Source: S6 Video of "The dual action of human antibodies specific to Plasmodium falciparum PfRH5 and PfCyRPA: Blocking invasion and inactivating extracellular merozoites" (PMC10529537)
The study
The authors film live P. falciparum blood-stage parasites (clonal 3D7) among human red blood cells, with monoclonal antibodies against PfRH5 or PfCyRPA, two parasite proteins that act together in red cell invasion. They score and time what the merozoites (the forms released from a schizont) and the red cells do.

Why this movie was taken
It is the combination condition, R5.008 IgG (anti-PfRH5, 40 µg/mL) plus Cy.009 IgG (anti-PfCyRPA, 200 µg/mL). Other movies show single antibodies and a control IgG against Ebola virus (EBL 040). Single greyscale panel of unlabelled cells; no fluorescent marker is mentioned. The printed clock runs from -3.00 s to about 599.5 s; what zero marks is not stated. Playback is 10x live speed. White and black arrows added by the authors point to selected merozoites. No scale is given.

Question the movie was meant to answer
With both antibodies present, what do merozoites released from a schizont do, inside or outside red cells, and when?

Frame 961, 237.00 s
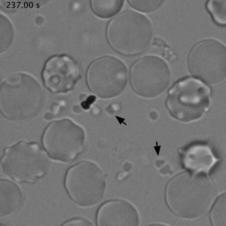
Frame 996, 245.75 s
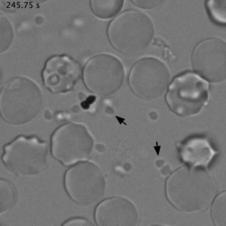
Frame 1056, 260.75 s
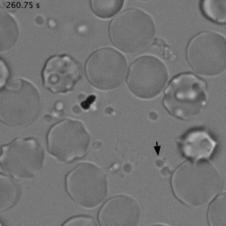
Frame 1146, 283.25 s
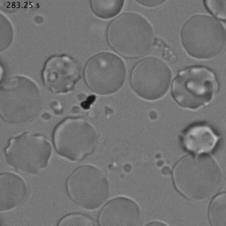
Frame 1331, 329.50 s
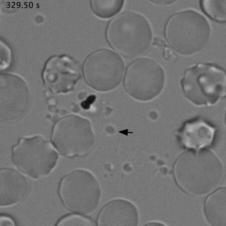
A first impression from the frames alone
Merozoites outside red cells remodel into lobed, branched, beaded and looped forms. Seen: compact round parasites gain a projection (about 226 s), split into two lobes (about 276 s), branch (about 345-360 s) and end as beaded or curled forms, with no host membrane around them. Known: amoeboid and ring shapes normally follow entry. The earlier notes record that free merozoites in the control IgG film stay round for ten minutes. Inference: blocking after attachment, or antibody on PfRH5-PfCyRPA, may start a ring-like programme without a host. Fragmentation could account for some of the beads.

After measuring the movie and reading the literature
Antibody-blocked malaria parasites change shape outside red cells
With two blocking antibodies present, seven of eight malaria parasites followed outside red cells lost their round shape and sprouted ring-stage-like branches within ten minutes, a change the source paper itself reports, counts and names "pseudo-rings".

No marker in this film tests whether the changing parasites are intact, and one followed merozoite did not change at all. The shape change is confirmed; its cause is inferred.

A malaria merozoite normally stays a compact oval until it enters a red cell, then becomes irregular and amoeboid as a ring-stage parasite. Here, with antibodies to PfRH5 and PfCyRPA, merozoites left in the medium go through a similar sequence without a host. Of eight hand-picked free bodies, seven became lobed, elongated, branched or beaded by 599.5 s. The change was asynchronous: one body was notched near 300 s and branched by about 426 s, another stayed round until about 426 s and ended four times as long as wide. The eighth drifted in at about 200 s and stayed round in all 33 samples.

Other films differ by antibody. Seven of seven bodies in control IgG and five of five in Cy.003 stayed compact; three of three in R5.004 became irregular. R5.008 shows a few by eye. Cy.007 IgG is weaker evidence: two of four were clean, and two beside cells failed the compactness rule without visible branching. There is one film per condition. Lobe splitting and bead number are near the resolution limit, and one branched object predates this egress.

The first reader's interpretation, a ring-like programme started without a host, is the authors' own. They call the forms pseudo-rings and report mean values for this combination of 100% pseudopods, 100% pre-rings and 95.59% amoeboid forms, against 10.73%, 7.48% and 2.82% in control IgG (Fig 4). The legend of this video says its black arrows mark the change at about four minutes. Figs 1-3 and S2 cover invasion rather than extracellular shape. Red cell contact was reportedly not needed, favouring antibody binding over a block after attachment; I did not test this. Their proposed trigger, cross-linked PfRH5 mimicking basigin, is untested.

The main rival is lysis or fragmentation. Retained GFP and a nucleus speak against it, but only for R5.004 alone, so late break-up of some bodies here is open. Ring identity by growth or gene expression is not shown.

Conclusion: a real and repeated shape change, already a headline result of the source paper. The round holdout does not contradict the paper, which scored up to twenty minutes. As a new finding its value is low.

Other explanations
1. Lysis or fragmentation as the main cause, about 8%. For: thin, faint, beaded ends (M1's largest dark patch falls from 48 to about 9 px). Against: bodies elongate and branch before fading; GFP kept in R5.004 pseudo-rings. Late break-up of some bodies stays possible because this antibody pair was not tested.
2. Ageing outside the host whatever the antibody, about 3%. For: the paper's few EBL 040 conversions (2.82% amoeboid). Against: 7 of 7 EBL 040 and 5 of 5 Cy.003 bodies stayed compact.
3. Focus, drift or earlier debris, about 1%. For: small image; one earlier branched object. Against: continuous tracks, stable background, sharp neighbours.
4. Block after attachment as the trigger (a rival on mechanism, not on the shape change). For: RON2L-blocked attached merozoites also convert, say the authors. Against: contact not required; Cy.007 blocks invasion with little conversion.

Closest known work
Nearest, opened: PMC10529537, the source paper: same movie, same phenomenon, same reading, more events. Left as new: nothing beyond one merozoite in this film that stayed round.
PMC12116788 (opened by passage): change to an amoeboid cell after entry; same shape programme, inside the host; no extracellular conversion in the passages read.
PMC4344246 (opened by passage): blocked PfRh5-basigin, live imaging; no pseudo-ring description returned by my word search.
PMC9712106 (opened by passage) and PMC7644091 (opened by passage): failed invasion in knockouts; no extracellular rings in the passages returned.
PMC6602525 (not opened): probably the 2019 R5.011/R5.016 study whose films the authors re-examined and say show pseudo-rings.

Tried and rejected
First tracking script returned nothing; replaced by checks. Bodies were hand-picked and not scored blind; last values for branched bodies describe only the nearest dark patch. Two S10 bodies beside cells failed the compactness rule (6/11 and 0/12 late) without visible branching, so S10 is weak as a control. Counting beads or branches dropped as near the resolution limit. 'All branched objects come from this egress' rejected. 'Every free merozoite converts in ten minutes' rejected. Repeated frames rejected. Cy.009-alone and Fab films not opened: five-movie limit used. Searches match titles and abstracts only.

